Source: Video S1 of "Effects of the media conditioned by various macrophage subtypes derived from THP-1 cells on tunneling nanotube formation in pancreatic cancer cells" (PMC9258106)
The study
The authors culture human pancreatic cancer cells (PANC-1) in medium conditioned by M0, M1 or M2 macrophages derived from THP-1 cells, and study tunneling nanotubes (TNTs), thin membrane tubes that connect cells, along with cell migration and invasion.

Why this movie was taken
To look at mitochondria in cells joined by a TNT. Two groups of PANC-1 cells were labelled separately, one with MitoTracker Green FM (green) and the other with MitoTracker Orange CMTMRos (orange), and imaged together by time-lapse confocal fluorescence. The text indicates M0 macrophage-conditioned medium; the caption does not state the medium. Single fluorescence view, one image every 10 min; the printed clock reads 100 min in the first usable frame and 1320 min in the last. White and red-edged arrowheads are drawn on the frames; their meaning is not explained. No scale bar is visible in the frames supplied.

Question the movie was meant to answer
What do the labelled mitochondria do over time in a TNT connecting two cells?

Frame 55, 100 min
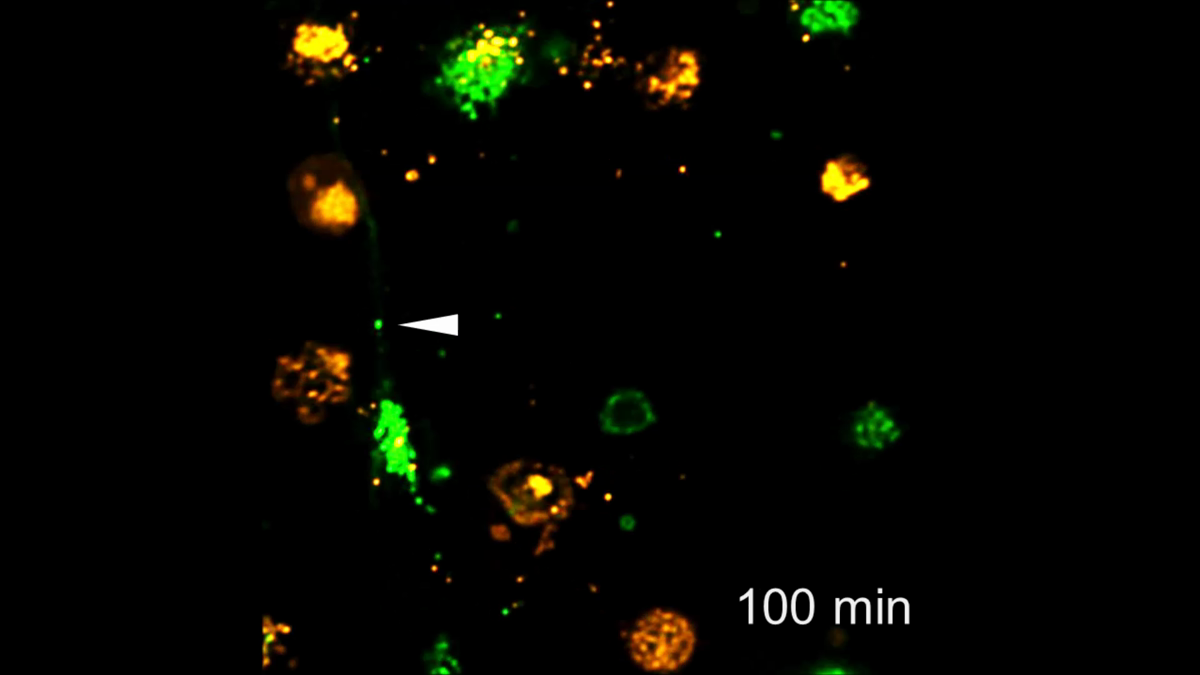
Two PANC-1 populations, one stained with MitoTracker Green and the other with MitoTracker Orange, share a dish, so the label on a mitochondrion hints at which cell it came from. In other cells, tunneling nanotubes are thin, actin-based membrane bridges, sometimes also containing microtubules, and motor proteins can carry organelles along them. The movie asks whether mitochondria enter such a bridge, how they move, and whether any reach the partner cell.

At 100 min a connection already seems to be in place. An elongated MitoTracker Green cell, packed with mitochondria, extends a long, faintly labelled process that skirts a rounded MitoTracker Orange cell and fades toward another Orange cell beyond. One compact Green punctum, marked by the arrowhead, sits in the process well away from the cell body. It is probably a mitochondrion or small fragment from the Green cell, but a single frame cannot show its direction. An Orange punctum lies on the faint far stretch, either inside the process or stuck to it.

The tube's dim signal is probably dye outside mitochondria, and no membrane marker shows whether its far end is open, or even attached. Several Green cells already contain Orange-positive spots, so dye leakage or uptake of the scattered labelled debris must be weighed against organelle transfer.

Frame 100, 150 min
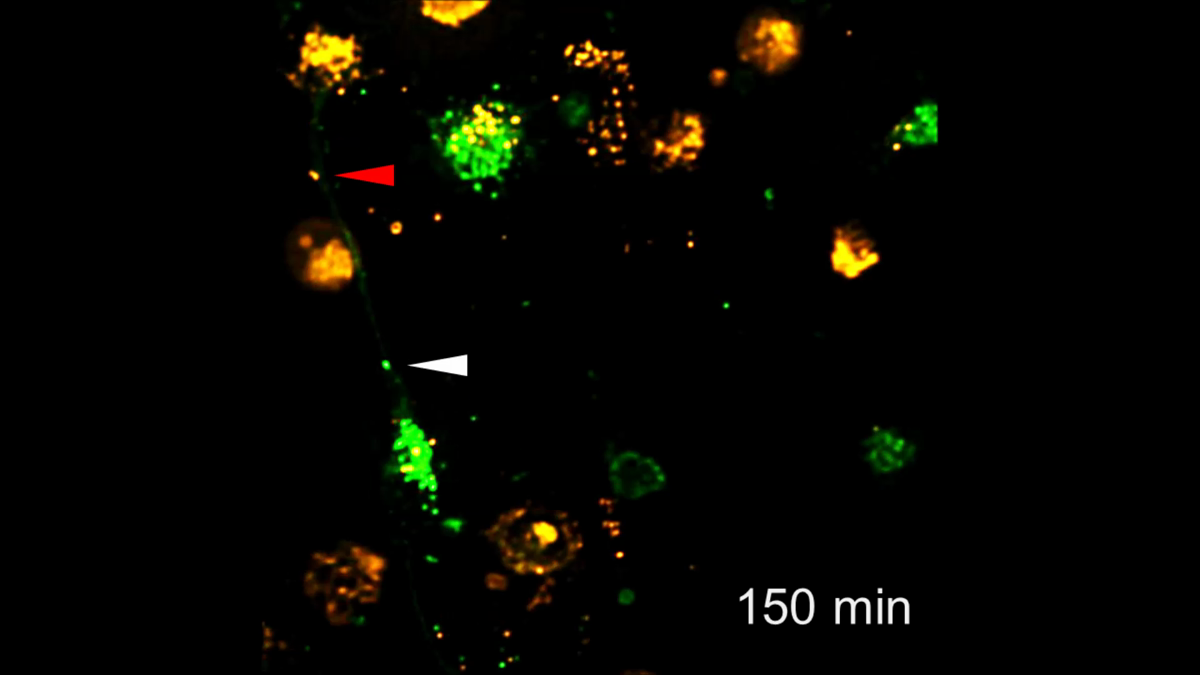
The tube now looks like a continuous bridge. Its faint MitoTracker Green signal runs past the rounded Orange cell to the edge of the upper Orange cell, strengthening the case for attachment, though not for an open end. Measured against the rounded cell and nearby debris, the Green cell advances while the upper Orange cell retreats. Their separation hardly changes, and a thin process trails behind the Green cell, so the two probably migrate in the same direction with the bridge between them.

This alters how the puncta read. The Green punctum ends nearer its own cell mainly because that cell body moved up behind it; it does not reach the partner. The marked Orange punctum emerges beside the upper Orange cell, then holds nearly still from 120 to 140 min as that cell withdraws. By 150 min the marked spot lies farther along, where another Orange spot had been: a fast motor-driven run is possible, but so is mistaken identity. It also sits at the tube's edge, so being inside is unproven.

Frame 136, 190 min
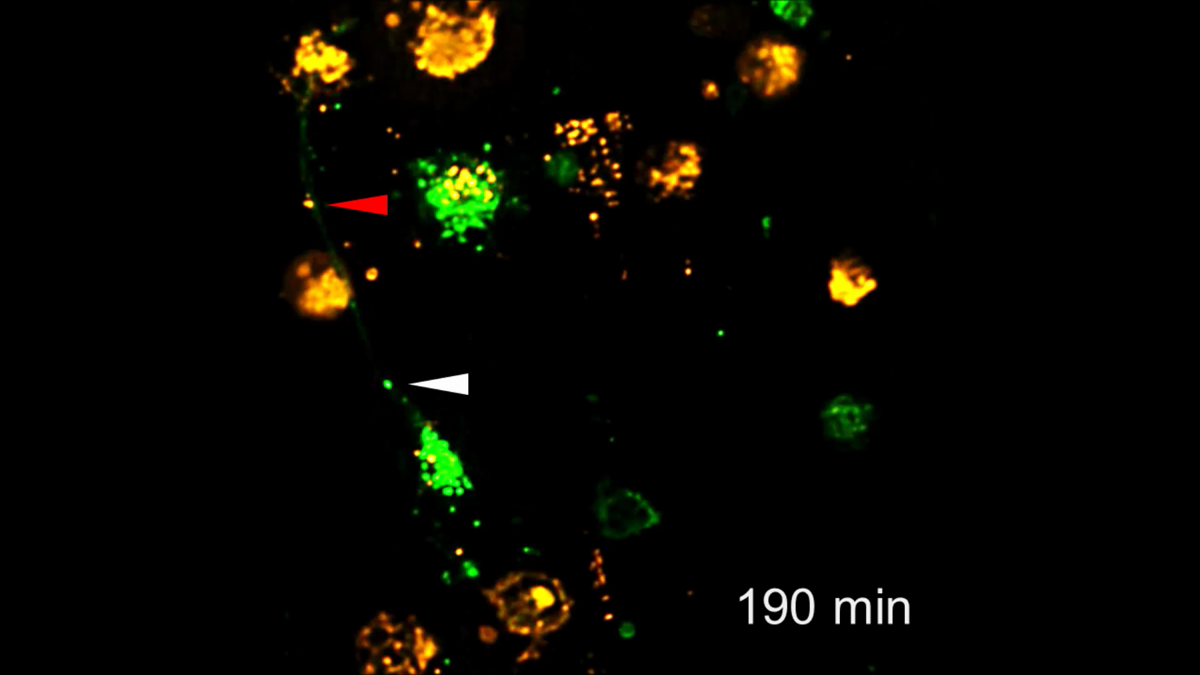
The bridge holds while its two cells keep travelling together, and neither marked punctum crosses. Relative to the rounded Orange cell and stationary debris, the upper Orange cell withdraws further and the Green cell body follows, swinging sideways so that the process now bends near the marked Green punctum. Their separation barely changes, so the bridge probably shifts or is remodelled rather than stretching.

The Green punctum advances only slightly, keeping roughly the same distance from its moving cell body. Being carried forward with the cell's process would explain this without motor transport. The Orange punctum stays beside the rounded cell as the upper Orange cell leaves it behind. That weakens the fast run considered earlier and fits material anchored at the tube's edge or on the substrate, though a stalled mitochondrion remains possible. Its brief doublet at 180 min is no proof of division.

The Green cell's trailing thread is no longer distinguishable, perhaps because the rear retracted or broke, leaving labelled fragments.

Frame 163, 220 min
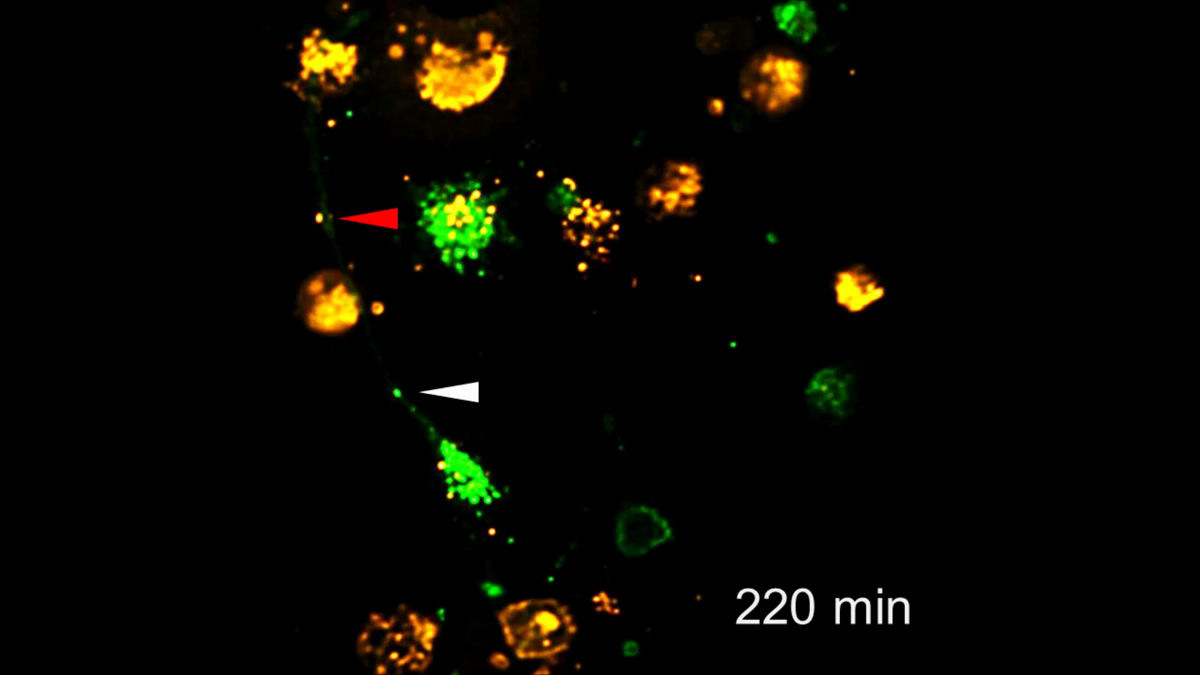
The bridge persists to 220 min, but neither marked punctum travels along it. Relative to stationary debris, the Green cell body shifts sideways and away from its marked punctum while the upper Orange cell withdraws slightly. The cells end a little farther apart, so the tube has probably lengthened slightly, by stretching or by drawing membrane from the Green cell, whose near process now looks straighter. The far stretch is dim but traceable.

The Green punctum barely moves while its cell body departs. That weakens my earlier idea of it being carried with the cell's process; a stalled or anchored mitochondrion, or a local swelling, fits better.

The Orange punctum also holds its place, and the tube now appears to run just beside it, favouring attachment outside. A fainter spot lies in the tube there, origin unknown.

The neighbouring Green cell keeps its Orange-positive spots while its Green mitochondria become more granular. This may reflect rounding or fragmentation, though a focus change could look similar.

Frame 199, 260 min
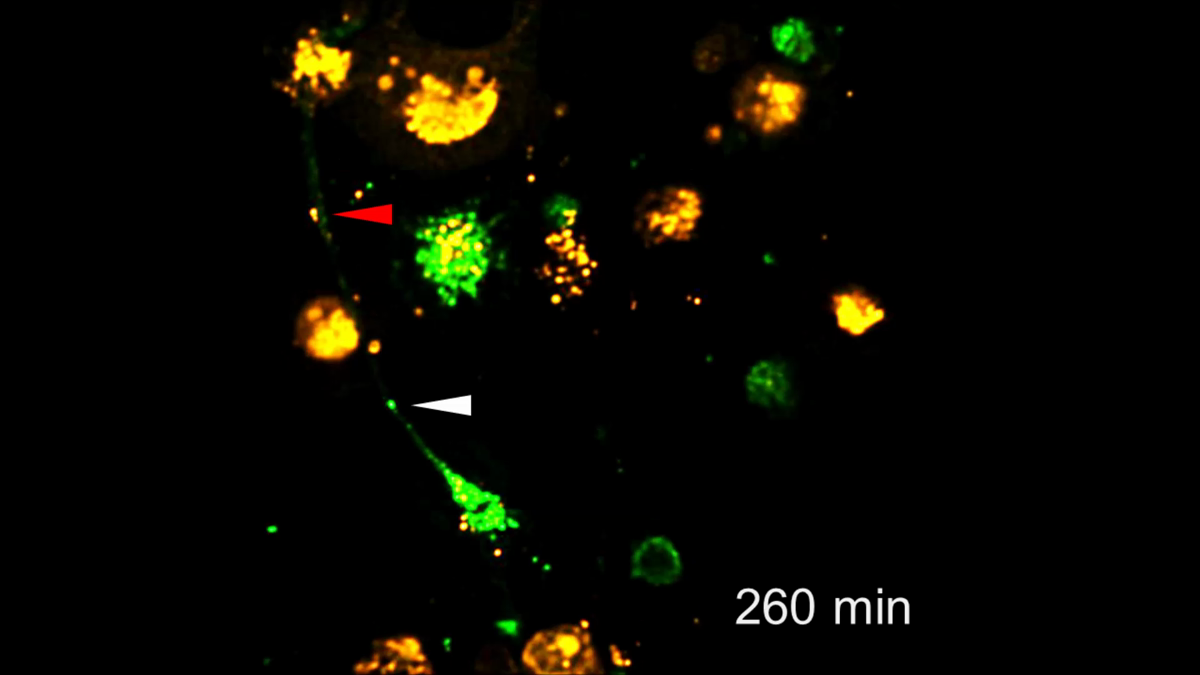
The bridge lengthens again by 260 min, and both marked puncta shift toward the upper Orange cell. Relative to stationary debris, that cell keeps withdrawing while the Green cell body slips slightly the other way. The Green cell's near end draws into a taper with a straighter, longer process, which suggests tension.

The Green punctum creeps forward by about a fifth of the rounded cell's diameter, widening the gap from its own cell body. The Orange punctum lags until 240 min, then advances by about 0.4 of a diameter in 20 min, roughly three times as far as the upper Orange cell withdraws in the same 20 min. Pulling from the far end could carry the Green punctum, but it cannot by itself make the Orange one outrun the cell doing the pulling. The Orange punctum also passes the fainter spot in the tube, so sliding along the bridge, slow transport or membrane being drawn in at the far end fits better for this step.

This weakens my earlier suggestion that the Orange punctum was fixed to the substrate; attachment to the tube or residence inside it now fits better. Its recurrent two-lobed shape suggests paired fragments, not proven division. Neither punctum reaches the partner.

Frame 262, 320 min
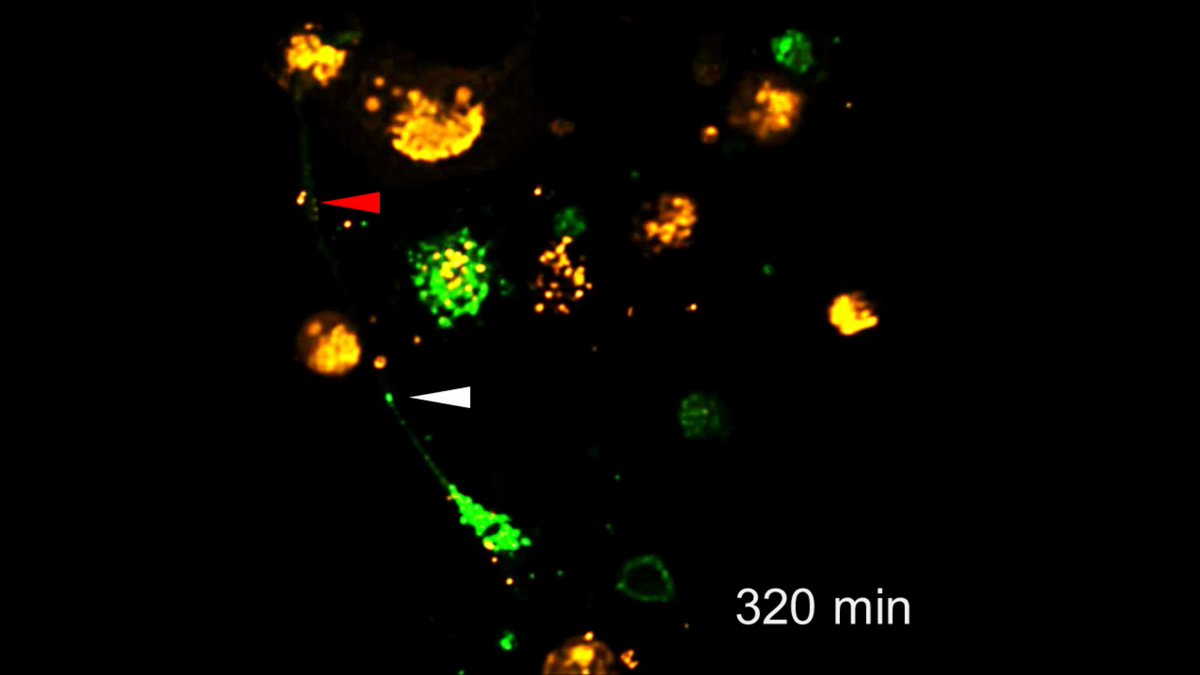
The bridge keeps lengthening, most plausibly by being drawn out of the Green cell. Measured against substrate debris, the Green cell body and the upper Orange cell move apart, adding roughly half a rounded-cell diameter between them. The Green punctum creeps steadily away from its own cell while its distance to the upper Orange cell barely changes. The added length therefore appears mainly between the Green cell and this punctum, as expected if tension pulls membrane from the tapered cell end. Local stretching is also possible. The punctum is probably carried along with the far segment, so its advance need not involve motors.

The Orange doublet likewise keeps nearly the same distance from the retreating upper Orange cell. By 320 min it lies clearly beside the tube, while faint spots remain along the tube itself. This weakens the residence-inside option and favours material tethered outside or a side bulge. Neither punctum reaches a partner. Past the rounded cell, the tube is barely traceable, consistent with thinning or defocus.

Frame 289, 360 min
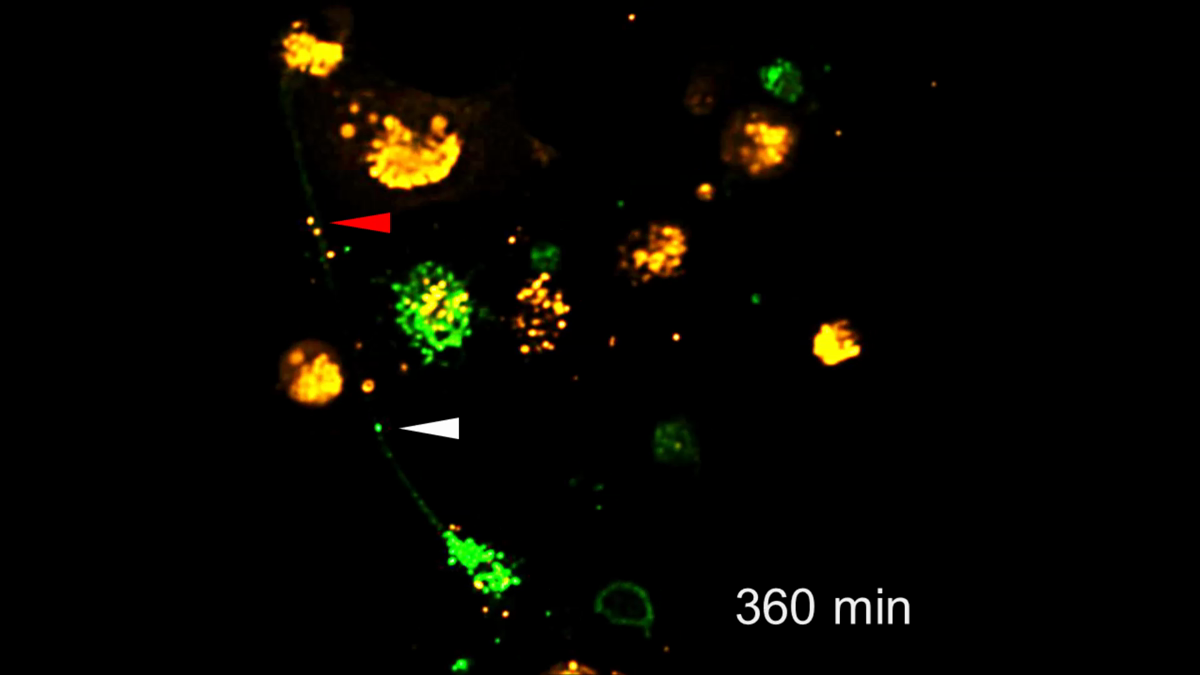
The bridge's two cells keep pulling apart, and both marked puncta stop following the upper Orange cell, the Orange one only after 340 min. Against stationary debris, that cell withdraws about half a rounded-cell diameter and the Green cell body slips back about a quarter. The Green punctum barely moves, so its gap to both cells widens. This weakens my earlier idea that new length comes mainly from the Green cell: most is now added on the far side. The middle of the bridge may be anchored while both segments are drawn out, though its dim stretch by the rounded cell is barely traceable, so a break cannot be excluded. The Green punctum does not visibly recoil.

The Orange doublet follows the upper cell by about a quarter diameter until 340 min, then stalls, begins to slip back by 360 min and lies closer to the tube. At 340 min another Orange spot appears beside the doublet; from 350 min two separate spots remain here, while a loose Orange spot with a Green companion, drifting beside the bridge, comes up against the tube. Separation of the doublet, or its merging while the newcomer approaches, are both possible, so division or motor transport is unproven. No transfer is seen.

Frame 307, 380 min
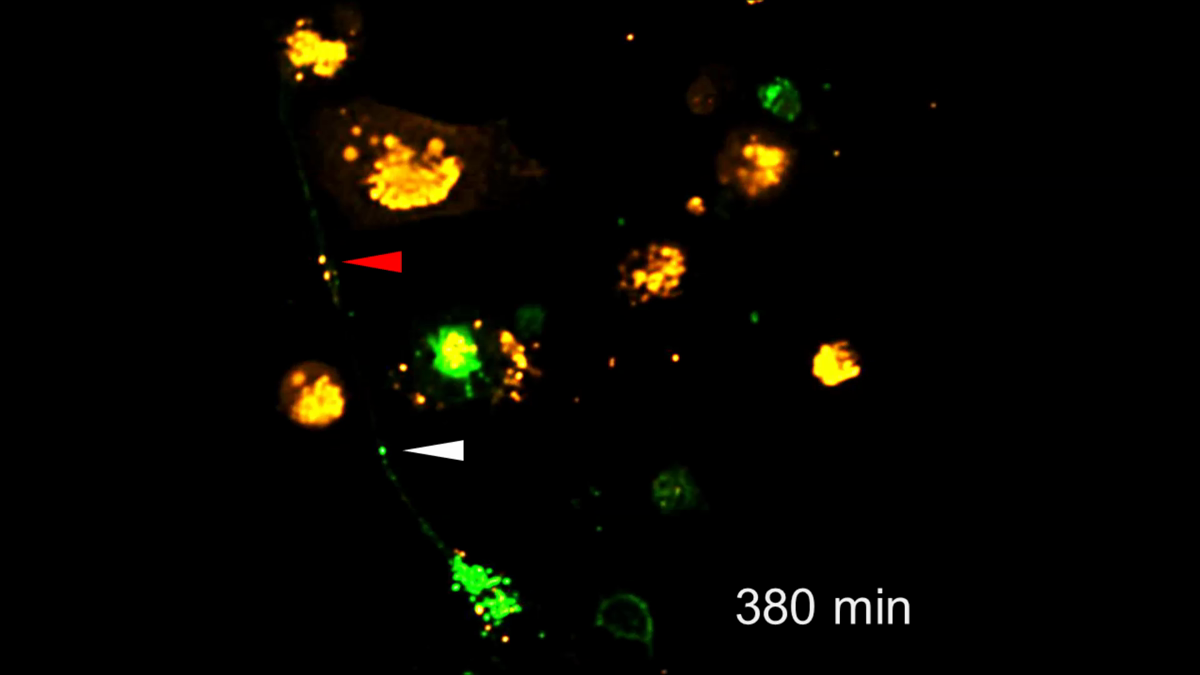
The bridge is still intact, and its Orange spots now reverse direction. By 370 min a faint line runs from the upper Orange cell past the rounded cell to the Green punctum, which argues against the break I left open at 360 min. Relative to debris, the upper Orange cell withdraws by about a third of a rounded-cell diameter, yet the Orange spots shift a similar distance toward the Green cell. Simple pulling by the retreating cell cannot explain this; motor-driven movement, sliding along the tube or recoil could. Three spots line up along the tube at 370 min, but only two bright ones remain at 380 min, with a fainter one nearby, so individual identities are uncertain. The Green punctum hardly moves, and no transfer is seen.

The neighbouring Green cell changes abruptly within 10 min: its spread mitochondria collapse into a dense central mass, and it shifts nearer the adjacent Orange spots. Contraction or a stress response is possible; engulfment or fusion is unproven.

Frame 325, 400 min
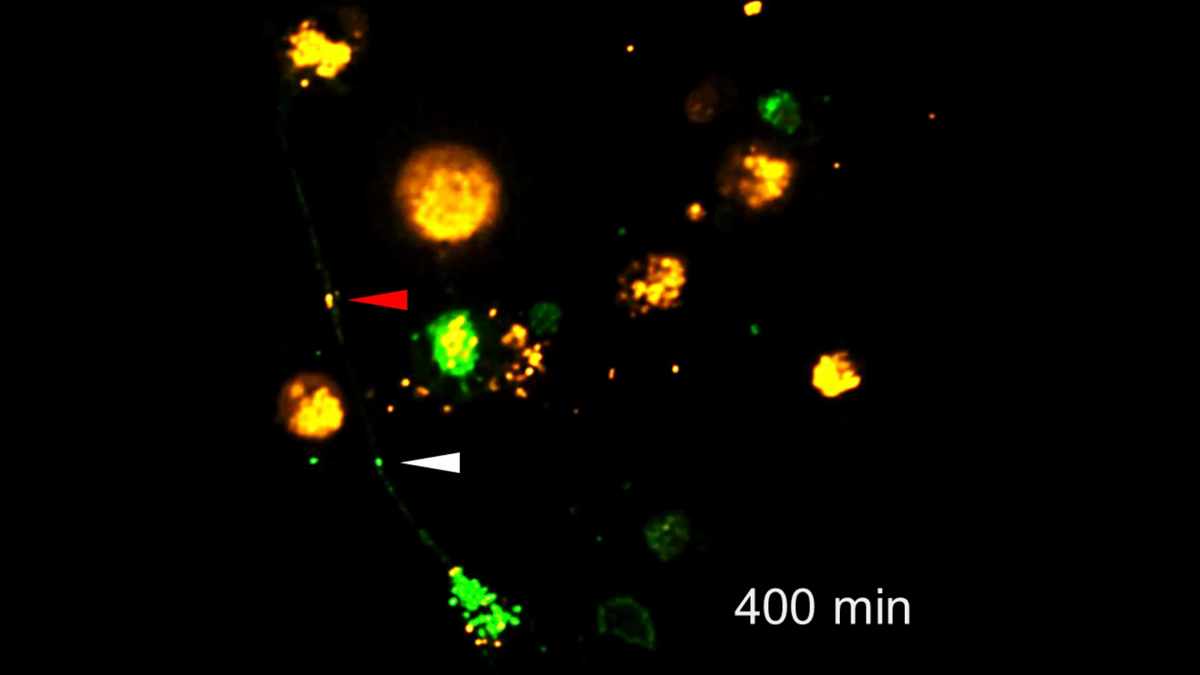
The bridge stays continuous and its Orange spots keep moving toward the Green cell, strengthening the reversal noted at 380 min. Relative to debris, the upper spot travels nearly half a rounded-cell diameter, while the lower one covers less. They touch by 390 min and form one elongated spot by 400 min, from catching up or overlap rather than demonstrated fusion. A faint thickened stretch of tube beside them shifts the same way, so the spots may ride on a sliding segment. Their unequal speeds and steady advance over 20 min make simple recoil less likely; motor transport remains possible. The Green punctum stays put, and no transfer is seen.

The large Orange cell beside the bridge abruptly rounds up by 390 min and is spherical by 400 min. Its protrusions retract, and its label gathers into a more uniform ball. Mitotic rounding is plausible, but detachment or early death could look similar without a chromatin marker. The tube survives this neighbour's contraction, so it probably does not depend on that cell for support.

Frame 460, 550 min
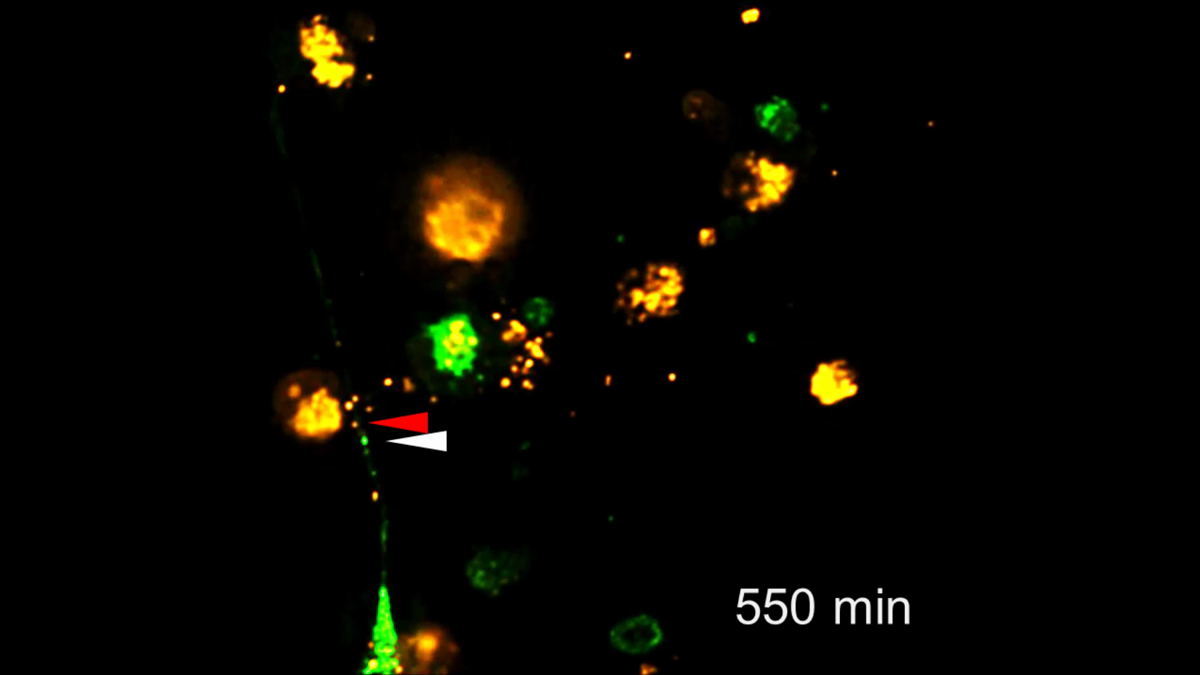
Orange and Green spots now move in opposite directions along the bridge, while the Green cell itself swings sideways by about one and a half rounded-cell diameters, mostly between 430 and 520 min, and straightens the bridge as its body becomes more tapered. Relative to debris, the bright Orange spot travels about one and a half diameters toward the Green cell until about 510 min, then stalls beside the rounded cell. By 550 min the mark lies on a fainter spot farther along, so the bright spot itself has not gone on. The Green punctum stalls until about 470 min, then creeps nearly half a diameter toward the upper Orange cell.

Another Orange-positive spot leaves the Green cell's tip after 440 min and advances more than one diameter the same way, faster than the Green punctum, often at the tube's flank rather than its centre. Opposing directions and unequal speeds argue against the tube sliding as one piece. Motors inside or surface flow outside could explain them. If the rounded cell is 15–20 µm across, however, the bright Orange spot averages only a few nanometres per second, about a tenth of the mean for mitochondria in B-lymphoma nanotubes (about 28 nm/s, PMC11011538), though 10-min sampling would hide runs and pauses. No spot completes a crossing.

The large Orange cell develops small bulges but does not divide within 150 min, weakening my suggestion of normal mitotic rounding; stress, death or mitotic arrest fits better.

